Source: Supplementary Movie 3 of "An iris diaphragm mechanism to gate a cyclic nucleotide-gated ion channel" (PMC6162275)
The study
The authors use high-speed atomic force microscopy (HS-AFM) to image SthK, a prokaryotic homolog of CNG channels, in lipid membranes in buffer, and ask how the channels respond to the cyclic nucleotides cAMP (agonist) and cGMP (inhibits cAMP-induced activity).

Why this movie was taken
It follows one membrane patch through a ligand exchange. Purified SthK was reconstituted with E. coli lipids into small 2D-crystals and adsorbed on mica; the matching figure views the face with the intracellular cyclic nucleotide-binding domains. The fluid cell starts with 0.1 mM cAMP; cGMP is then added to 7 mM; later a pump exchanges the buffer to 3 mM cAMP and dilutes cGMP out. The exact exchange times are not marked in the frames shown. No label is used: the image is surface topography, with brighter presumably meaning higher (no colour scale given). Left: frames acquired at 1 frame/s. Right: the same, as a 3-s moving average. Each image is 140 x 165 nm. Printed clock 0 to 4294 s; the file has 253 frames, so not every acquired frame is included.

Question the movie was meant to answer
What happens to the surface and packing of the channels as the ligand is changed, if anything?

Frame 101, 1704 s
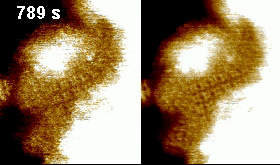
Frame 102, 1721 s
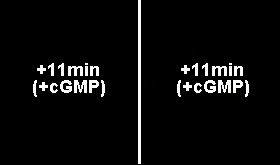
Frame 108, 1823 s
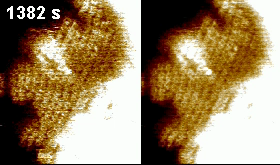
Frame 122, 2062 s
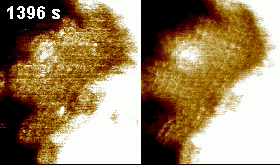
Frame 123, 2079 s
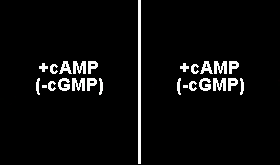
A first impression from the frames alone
CGMP surface looks like the cAMP crystal with its 11 nm repeat lost and only its diagonal repeat (about 7.7 nm) left. Seen: at printed 1382-1389 s the about 11 nm rows are almost gone, and finer rows about 7.7 nm apart run at roughly 45 degrees to them (spacings from the notes). Established: in a square lattice the diagonal spacing is a/√2, which for 10.9 nm is 7.7 nm. Inference: the tetramers may stay on the same lattice while the centre and corner of each cell become nearly equal in height, so the surface becomes pseudo-centred. That could happen if CNBDs rise or close into the dark gaps. It could also happen if a second, formerly low set of features between the blocks, such as oppositely inserted channels, now contributes equally. The movie does not separate these two readings, and they give different pictures of the crystal and of the CNBD movement.

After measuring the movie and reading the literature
Channel crystal halves its repeat under cGMP
When cGMP replaces cAMP, two kinds of channel that sit at different heights and angles in the crystal become alike, so the repeating unit shrinks from two channels to one and the visible rows turn by 45 degrees; the paper already reports this.

SthK channels pack as a square crystal, and the question was why its 11 nm rows vanish in cGMP and leave finer diagonal rows. Two things could not be settled here. The movie has no height scale, so tetramer heights and insertion rest on the paper. And a test of whether each channel keeps its site went against that idea: in Movie 1 the diagonal's phase stayed within 45 degrees in only 7 of 21 overlapping windows, close to chance, although the spacing shifts during the change and drift was not removed.

The observation itself is real. In cAMP the 11 nm order stands above its own rotated control in 37 of 39 windows and the diagonal in 2 of 39. In cGMP at frames 108-116 this reverses, to 3 of 33 and 28 of 33, and frames 117-122 agree. The 11 nm order returns in 22 of 36 windows at the end in cAMP. Over the whole patch the cAMP repeats are 10.8 and 11.2 nm, and the cGMP rows are 7.8 nm apart, within a few degrees of the old diagonal. The shoulder is a full square net. The core shows mainly one set of rows, and rows in the marginal lobe lie about 20 degrees off, so the lobe is not a simple remnant of the old crystal.

Both other movies repeat the change: Movie 1 goes from 38 of 40 windows to 5 of 34 for the long repeat, and Movie 2 from 42 of 64 to 3 of 47. Movie 2 is less clean, because its diagonal is already strong in cAMP and a weak long-repeat spot survives in the core.

The first reader's idea of a pseudo-centred surface is close, but neither cause it offered is the answer. The paper shows that the 11.6 nm cAMP cell holds two tetramers inserted the same way round, rotated and about 0.3 nm apart in height, on both membrane faces. In cGMP both rise to one level and the cell becomes 8.1 nm with one tetramer. The extra features are the lower tetramers. Oppositely inserted channels would give about 5 nm of corrugation, and the crystals are nearly flat.

This patch and moment appear in Fig. 4a at 23 min, the levelling is drawn in Supplementary Fig. 2c, and the same lattice forms without any ligand. The related MloK1 study shows rising binding domains in single channels and, in the part read, no change of cell. The finding correctly recovers a published result, so its novelty is low.

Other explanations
1. CNBDs close into gaps between one tetramer per 11 nm cell: about 2%. Not testable from Fourier orders alone; against it, the paper resolves a second, lower tetramer on both membrane faces.
2. The second set is oppositely inserted: about 1%. Not testable in this uncalibrated movie; against it, up-and-down areas show about 5 nm corrugation while the crystals are nearly flat with 0.3 nm height classes.
3. Wholesale recrystallisation into an unrelated lattice: about 3% for core and shoulder. For it: the failed phase registry (7 of 21), the 4 deg turn, and the lobe 20 deg off. Against it: axes and spacings stay close to the old diagonals.
4. Noise, drift, blur or tip artefact: about 1%. Against it: own-angle controls, 3 of 3 movies, return in cAMP. Tip or scan direction may explain the unequal diagonals.

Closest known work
PMC6162275 (opened): the source; same movie, same lattice change, both cells and contents given. It differs only in not presenting Fourier orders or naming the sqrt2/45 deg relation. PMC5034309 (opened, Introduction end and much of Results): MloK1 by HS-AFM; same idea of CNBDs low with cAMP and higher when ligand is lost, but there single channels blink between heights and no change of unit cell is described in the part read (keyword search for lattice or unit cell found nothing). PMC6093708 (not opened, abstract): SthK cryo-EM in apo, cAMP and cGMP, no crystal. PMC7979858 (not opened, abstract): ligand-triggered phase transition in RNA crystals. AQP2 crystals with alternating heights are cited by the source, not opened. Left as new: nothing beyond a Fourier confirmation.

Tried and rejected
First registration locked to the printed clock (all shifts zero) and was redone on masked texture. Landmark-corrected phase added scatter, and the left window was unclear. Phase registry over 21 windows failed to beat chance clearly (7 of 21), so the claim that sites stay put was dropped. The first reader's two causes, gap filling and opposite insertion, are rejected on the paper's two-face data, not on my own measurement. Calibrated heights cannot be recovered from this movie.

